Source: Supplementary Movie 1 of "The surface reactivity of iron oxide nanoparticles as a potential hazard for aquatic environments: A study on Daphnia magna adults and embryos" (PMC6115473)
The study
The authors expose Daphnia magna adults and isolated embryos to SAMNs, bare (uncoated) maghemite nanoparticles about 11 nm across that respond to a magnet. They test acute and chronic toxicity, uptake and clearance, where the particles are found, and swimming.

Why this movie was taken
It belongs to the part on nanoparticle distribution after the acute exposure test, and shows living daphnids exposed to SAMNs in the presence of an external magnetic field. The acute tests used 1.25 to 20 mg/L SAMNs in Rocchetta mineral water for up to 48 h; the dose for this movie is not stated. No fluorescent marker is described. Living daphnids were filmed with a Leica MZ16 stereomicroscope and DFC-480 camera, probably also here, but this is not stated for this file. A red university title banner lies above a central picture panel, which is black in the first and last frames. Magnet position, number of animals, presence of controls, frame interval and scale are not given. Many frames are repeats (about 497 distinct of 5462).

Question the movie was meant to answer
Does an external magnetic field affect the swimming of daphnids exposed to SAMNs, and if so, how?

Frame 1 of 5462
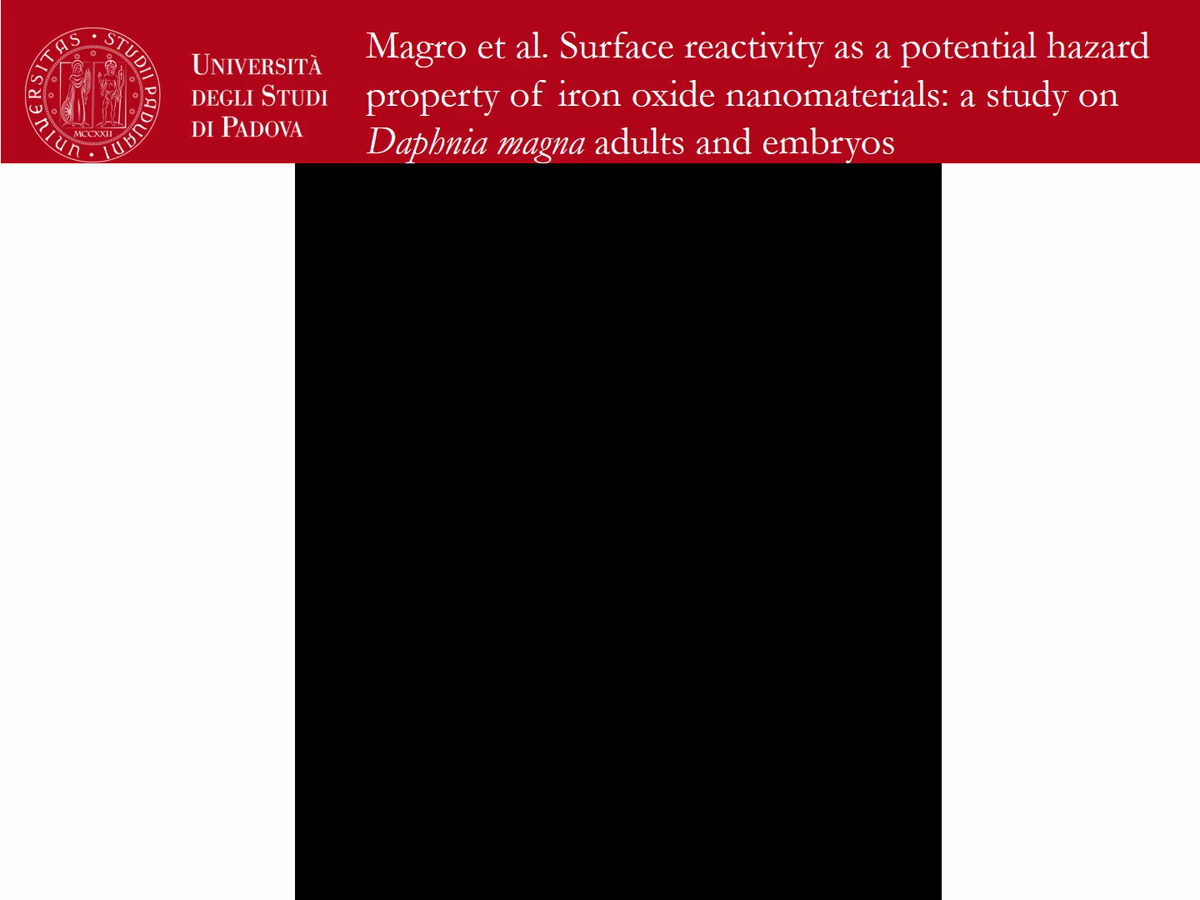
The system is a living water flea, Daphnia magna, a planktonic crustacean that swims and feeds at the same time. Paired second antennae, driven by muscles in the head, beat downward to produce its hopping strokes, and between strokes the slightly dense body sinks. Inside the transparent carapace, the thoracic limbs beat continuously, drawing water past filter combs that pass food to the mouth and gut. In other work, Daphnia shows poor selection among fine particles, so suspended SAMN clusters can be swallowed; they can also stick to the carapace and appendages. Single 11 nm grains are probably too small for the combs to sieve efficiently, so aggregates likely matter most.

Maghemite carried in the gut or on the cuticle would give the animal a magnetic load. The experiment asks whether a field gradient acting on that load can pull or turn the animal against its own antennal thrust. Drag toward the magnet would have to be told apart from voluntary steering, sinking, or weakness from toxicity, and without a visible control that separation may be hard.

No animal, particle or magnet is visible yet, because the picture panel is black, so the swimming state and particle load of the daphnids remain unknown.

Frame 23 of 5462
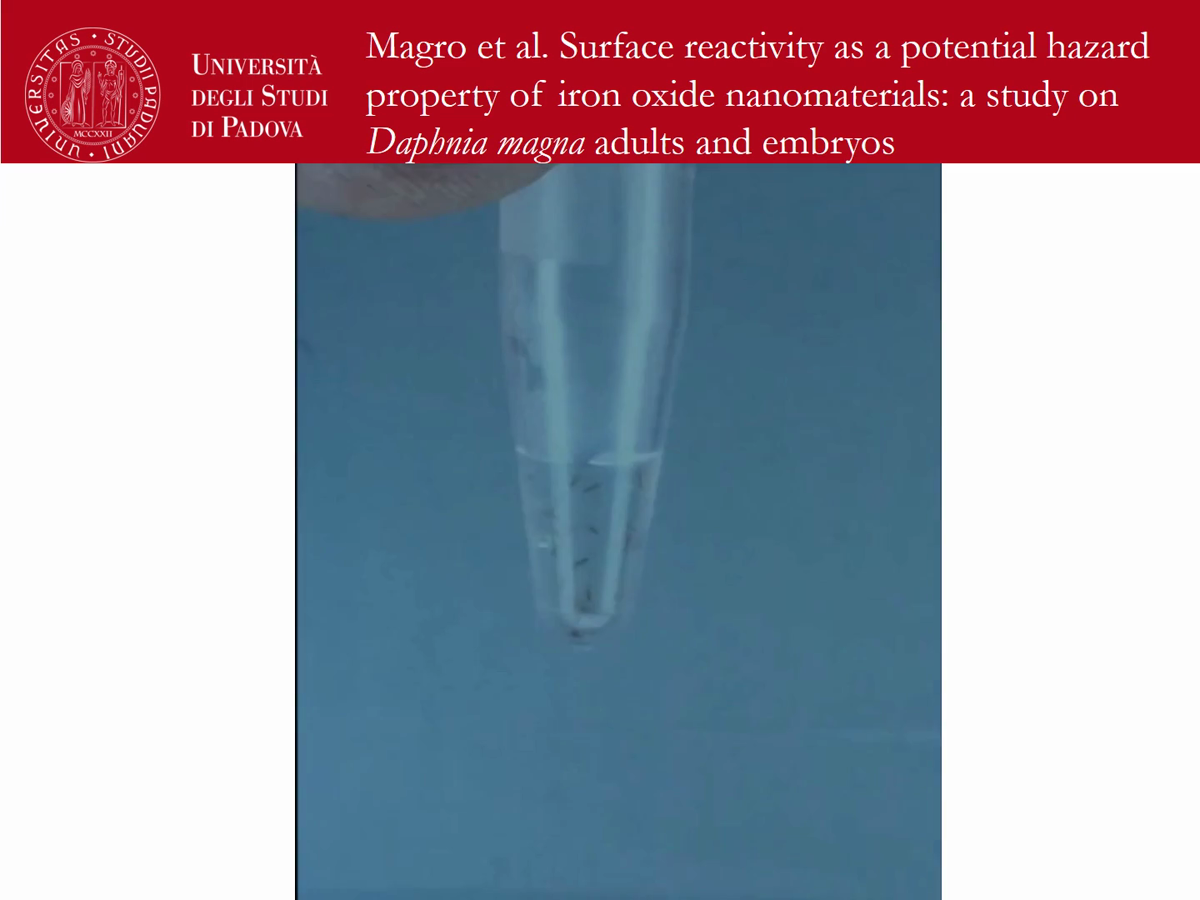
A group of daphnids probably shares a small volume of water in a hand-held conical tube, seen as roughly ten short dark bodies from just below the surface down to the tip. Since the carapace is nearly clear, each dark streak may be mostly a packed gut, and ingested maghemite would darken it in just this way. Algal food or loose SAMN aggregates could look similar at this scale, so the streaks do not yet prove uptake.

The animals are spread through the water column, with some dark material at the tip, which suggests that antennal strokes are still offsetting sinking in many of them. Some streaks seem to change position and tilt as the picture fades in, but the dim view makes this weak evidence, and the latest images show no clear movement. Antennae and limbs are not resolved. No magnet is visible, and the bodies share no obvious direction, so this may serve as a starting distribution for judging magnetic pull.

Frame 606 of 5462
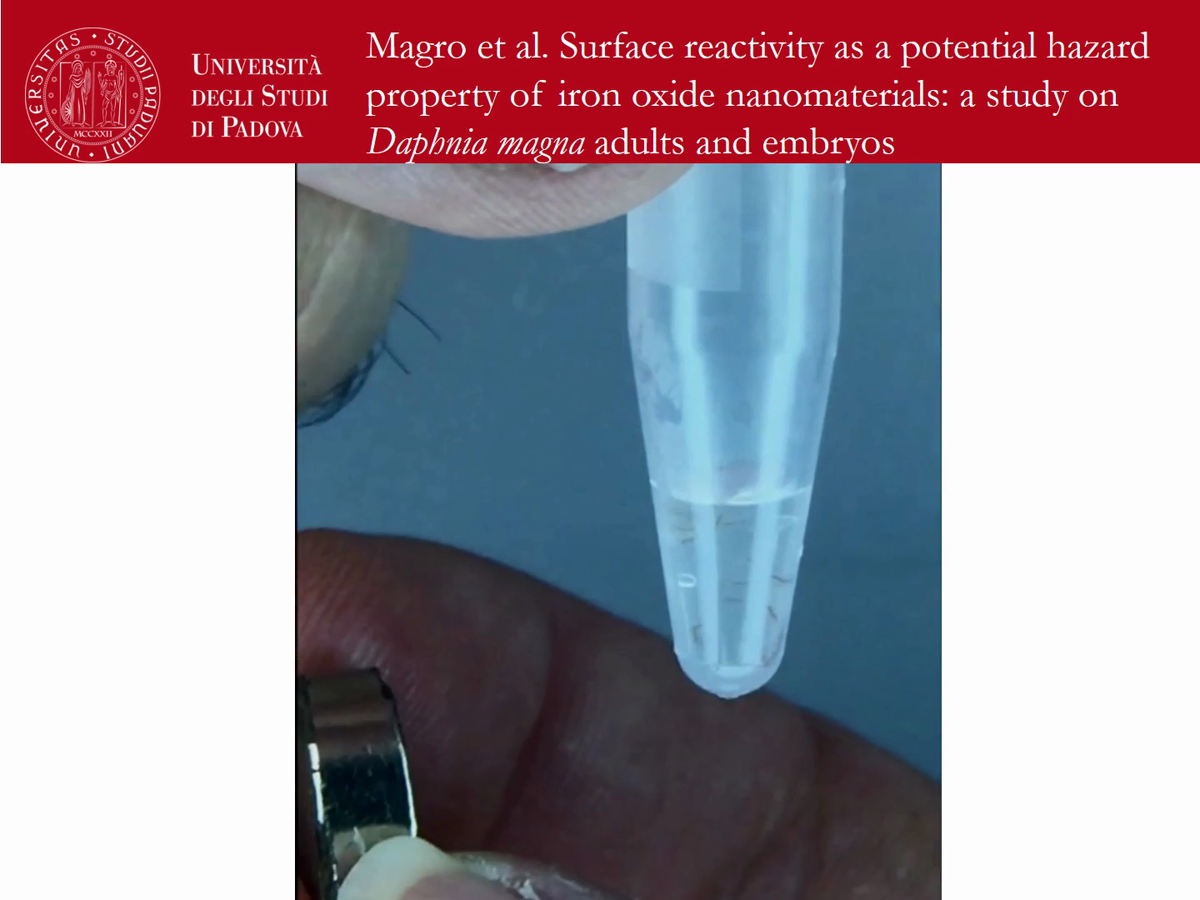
The daphnids appear to carry enough magnetic material for a nearby magnet to override their normal spacing. Three times the magnet comes up to the same wall, and each time most dark bodies stack along that wall, many level with one end toward it. Each time it is withdrawn, they spread back through the middle and to the far side, soon at mixed angles. That repeat points to animals held by a field gradient acting on maghemite in the gut or on the cuticle, then probably dispersed by antennal strokes once the pull weakens. After the first two releases a compact dark clump stays at the near side of the tip while the bodies leave, as loose particles or carcasses would, which separates passive load from swimmers. Tube movement could still help remix them, shade from the hand might steer them, and no unexposed control is visible.

The magnet is now on the opposite side, lower and farther off. The bodies occupy both walls and the middle, with several near the surface lying almost level. A weak pull at this distance is expected, because magnetic force falls steeply with separation, so capture toward the new side is not yet shown.

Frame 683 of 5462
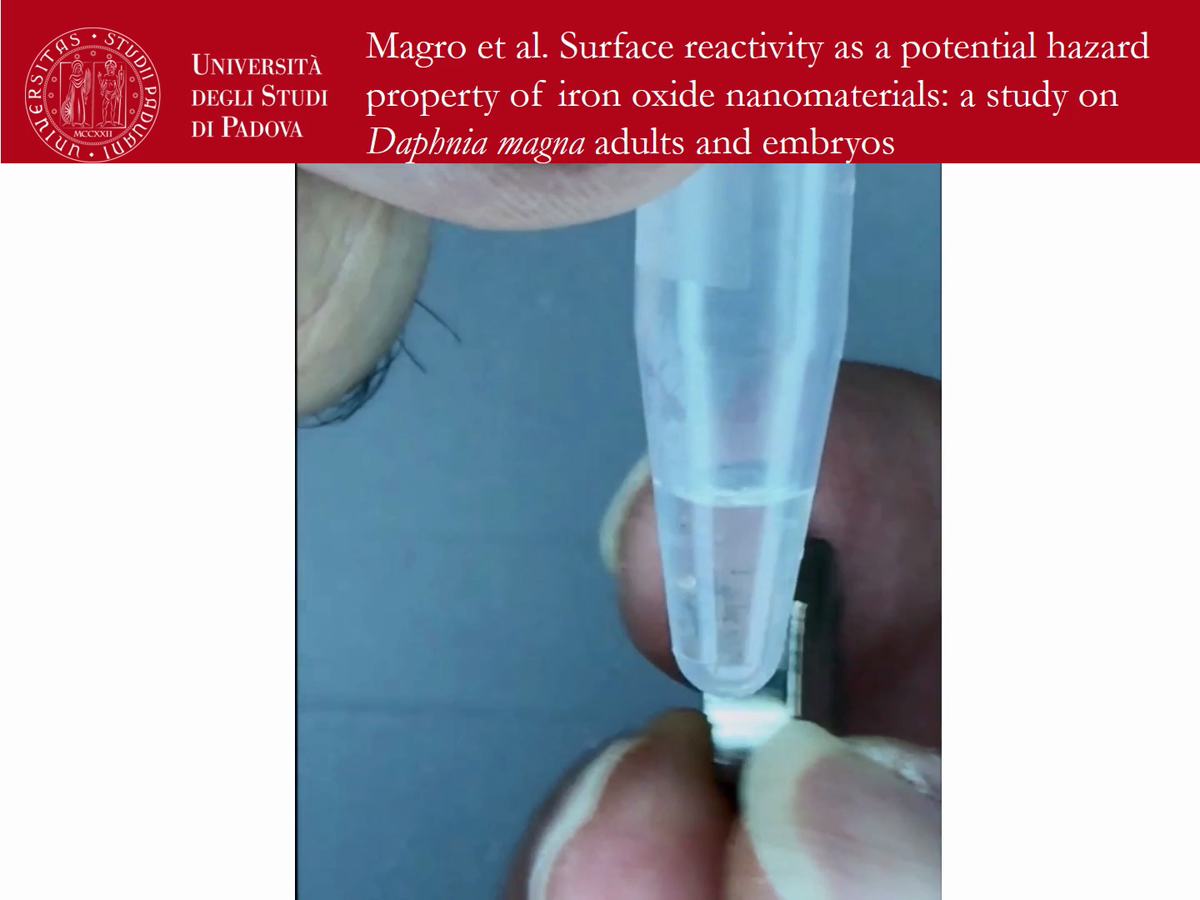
The daphnids now follow the magnet to the opposite side, the result still missing at the last note. As it approaches, the dark bodies shift from both walls and the middle toward the near wall, many lying roughly level with one end toward the magnet. With the magnet almost touching, they are seen mainly along that wall and the centre looks largely empty, although the finger behind the tube hides some of them. Reversing the side makes a fixed preference for one wall or a tilted tube less likely, and favours force on a maghemite load. The level posture suggests torque too: an elongated, particle-filled gut would tend to align with the field, overriding the usual upright hopping posture.

The magnet has just swung around to the first side. Some bodies remain at the abandoned wall and a few lie in mid-water, so recapture is probably only starting. Hand shade remains a rival cue, and antennal beating is unresolved.

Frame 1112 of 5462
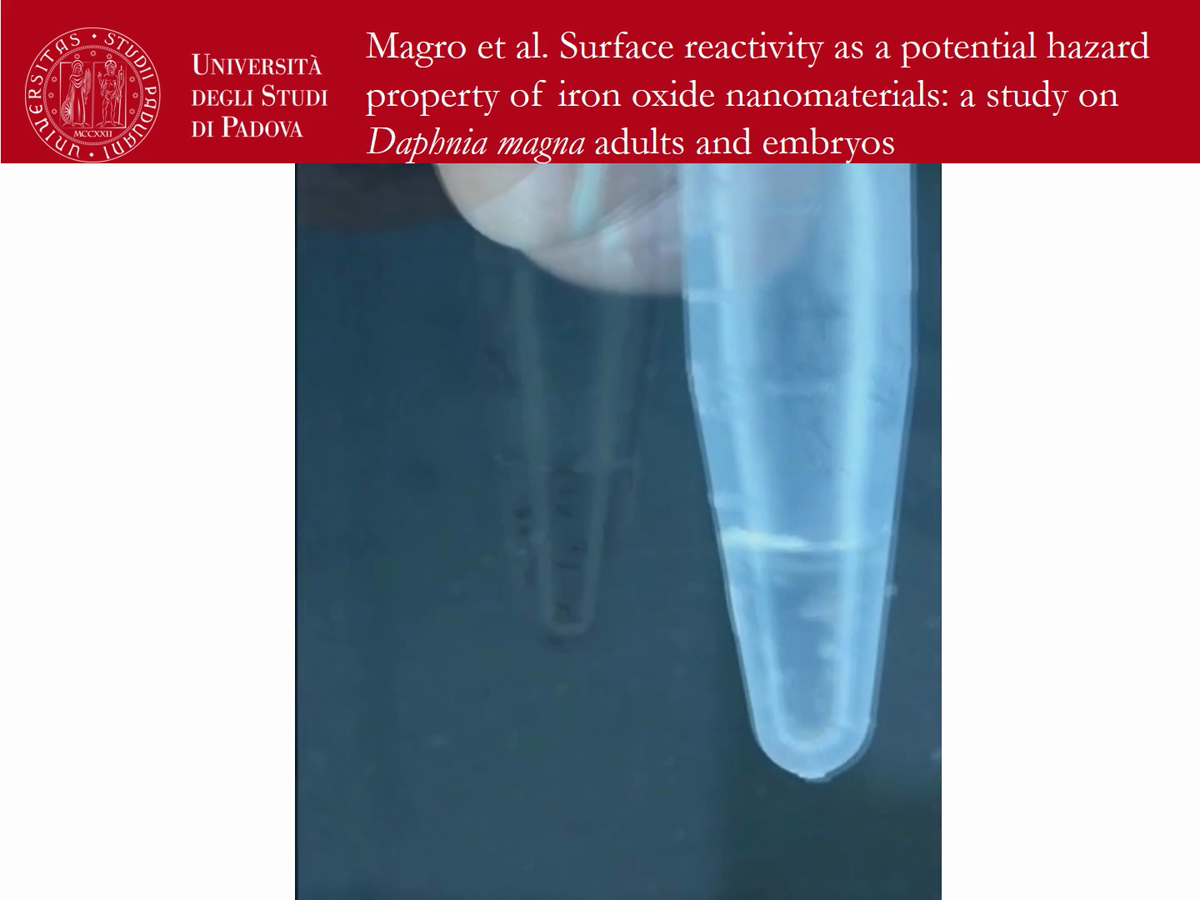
The daphnids now follow the magnet to a third place, the bottom of the tube, and then again to the first wall. After the last release they hang at mixed angles through the water. The hand then brings the magnet up beneath the tip. Bodies crowd into the lowest water, and when it leaves most of those visible are still bunched low, with the upper water nearly empty. They then climb back toward the surface. When the magnet is pressed to the first side, most visible bodies line that wall, and they occupy both sides after it is removed.

Pulling toward either wall and the tip is hard to explain by a fixed preference for one place, and favours force on a maghemite load. Weight alone could add to the sinking, but not to the sideways capture. Passive aggregates should mostly stay down, as a dark clump at the tip does, so the return to the upper water suggests the antennae still produce thrust and the hold does not quickly immobilise the animals. Stirring by the hand-held tube could contribute, and individual strokes remain unresolved.

The movie is now probably dissolving between shots: a faint tube with dark bodies appears beside a brighter one with only pale, blurred streaks. The new background is darker, which could by itself make translucent daphnids look pale, so neither exposure nor control status can be read from this blend.

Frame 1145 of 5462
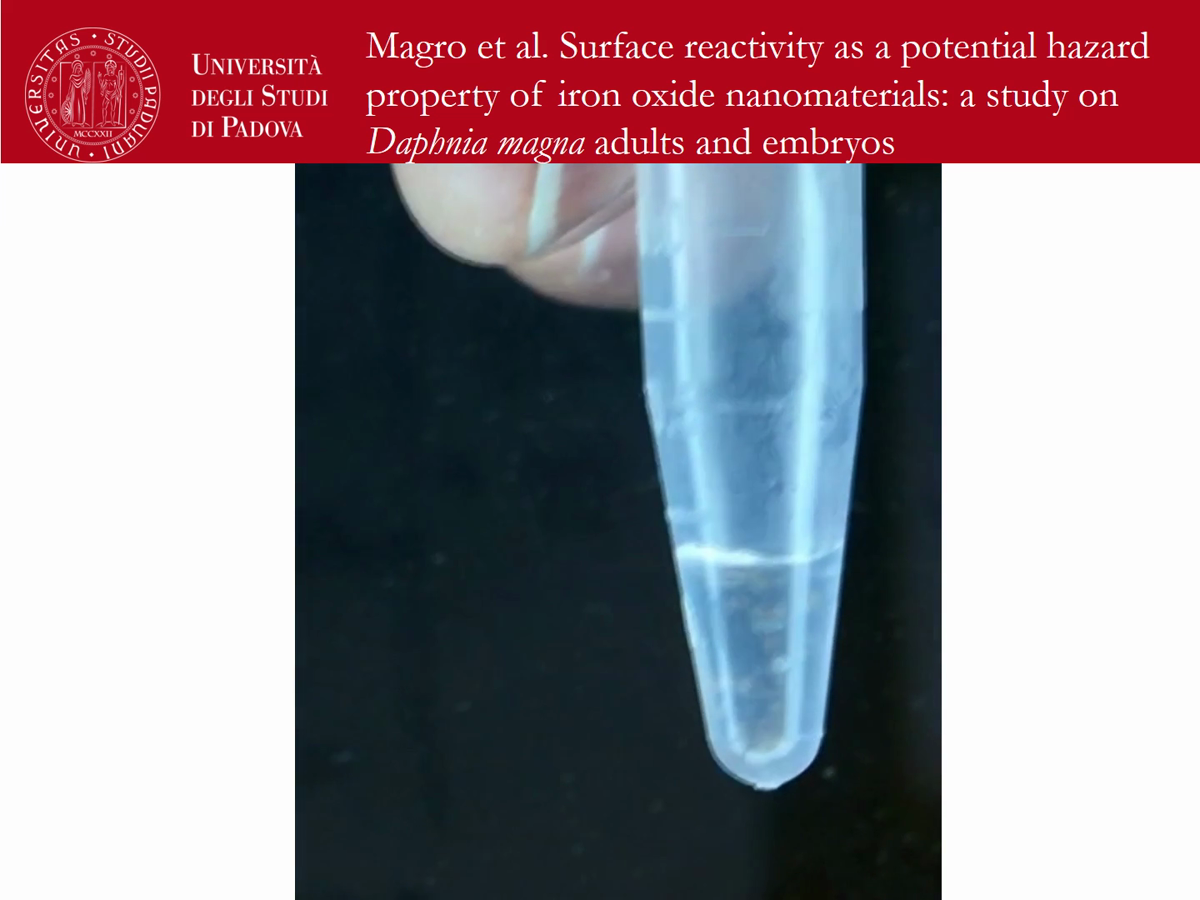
The second tube holds daphnids that look pale, but this probably reflects how they are lit more than what they carry. They appear as small, translucent, faintly tan flecks, unlike the dark streaks of the first group. Against the black background, a clear carapace and tissues scatter light and stand out, whereas a dark gut would tend to disappear. The contrast is therefore reversed between the two shots, and gut load cannot be compared by darkness. These animals could be exposed daphnids or unexposed controls, and nothing on the tube says which.

The flecks extend from just below the surface to near the tip, and their arrangement changes relative to the tube walls, so the animals are probably swimming freely. Hand movement and the clearing picture account for some of the change, and antennal strokes are unresolved. No magnet is visible, so this is only a field-free baseline. The useful test is whether these animals also gather when a magnet comes close.

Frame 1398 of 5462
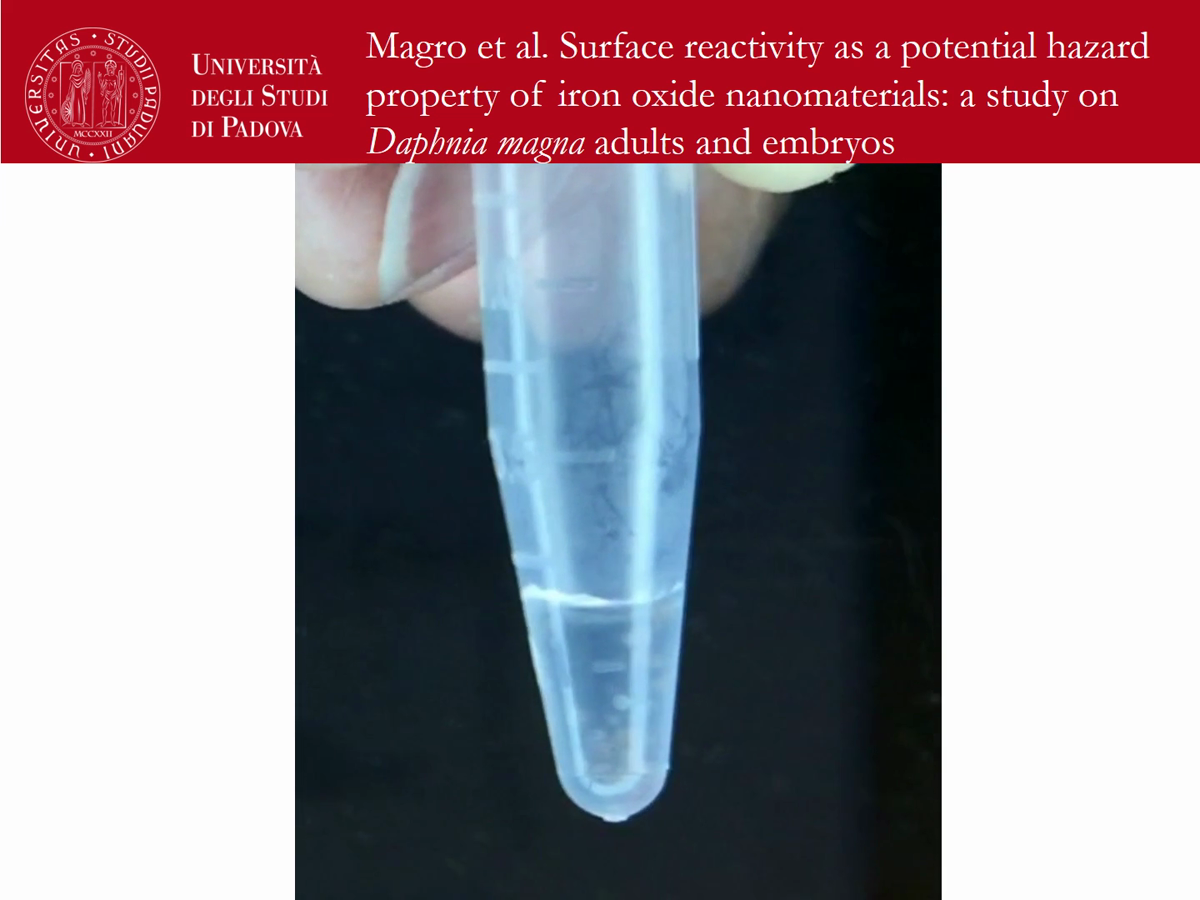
The pale daphnids are drawn to the magnet as the dark-looking group was. At first they are spread through the water, with several just below the surface. As the hand brings the dark-edged magnet up to one wall, tan bodies shift toward it and pack along it, many roughly level with one end at the wall, while the strip of water farther in, seen against the black background, is left almost empty. The finger hides animals in the far half, but not in that strip, so the layer is not just a matter of visibility. A maghemite load in the gut or on the cuticle explains this best, and it argues against the group being unexposed controls.

Once the hand withdraws, the layer is lost: bodies soon lie in mid-water and on both sides, as expected if antennal swimming disperses them when the pull fades. A fingertip then passes under the tip, and the tan bodies become sparse higher up and denser low in the tube. A magnet held out of view below could do this, but so could ordinary sinking. Hand shade accompanies each approach and remains a rival cue.

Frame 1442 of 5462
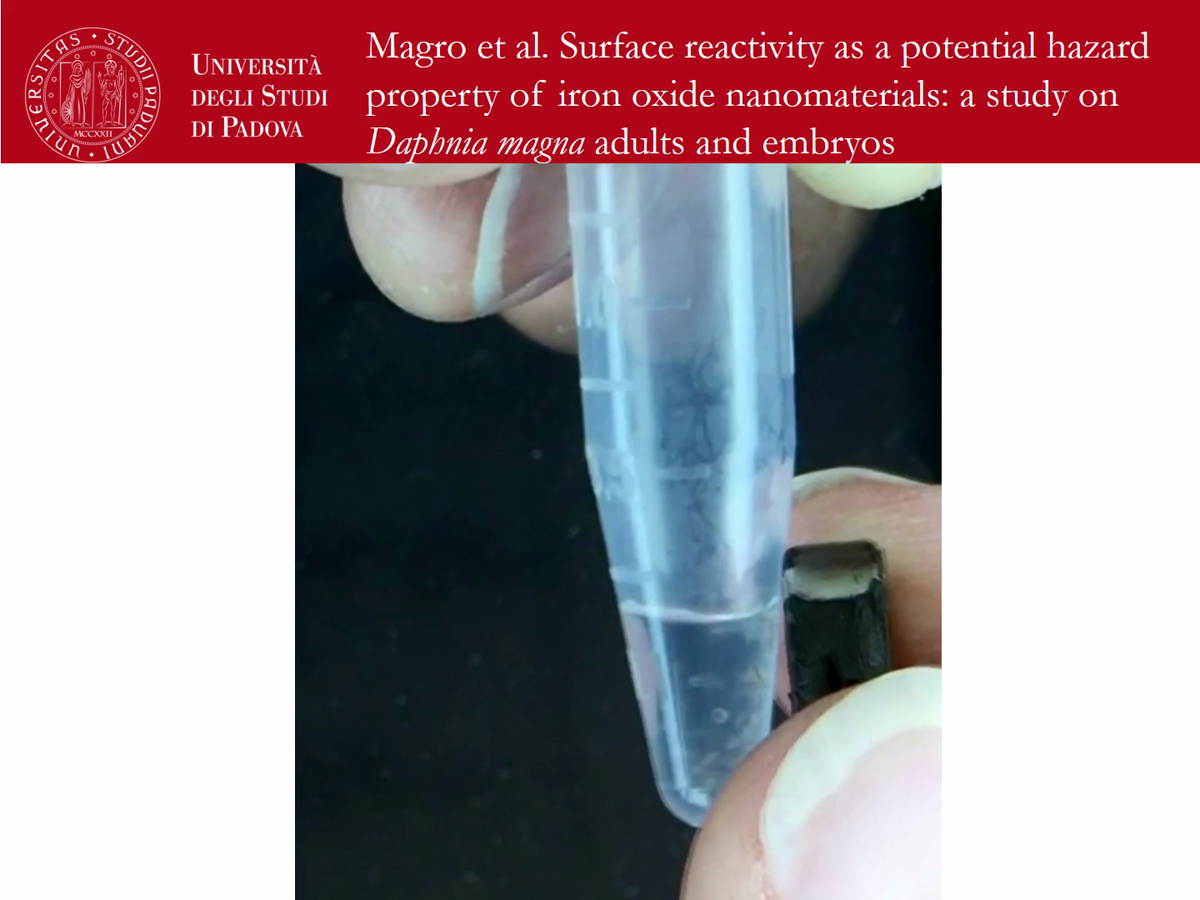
The pale daphnids are being captured a second time. Before the magnet arrives, most visible tan bodies lie low in the tube, well separated, with few near either wall higher up. As the magnet, now plainly visible, closes on one wall, they shift across and upward within a few views. By the time it is close they form a patchy band along the near wall from just below the surface down to the thumb, and the middle of the water has largely cleared. Thin dark lines begin to show within some of these bodies, which may be filled guts seen against a lighter backing.

Movement toward the magnet, including upward movement by animals that had been low, is what a field pulling on a maghemite load would produce. Voluntary swimming toward the hand is not excluded, since hand and magnet come together, and the tube tilts slightly. The gathering is still in progress: a few bodies remain in mid-water and the thumb hides part of the tip. The group behaves as exposed animals would, so there is still no visible control.

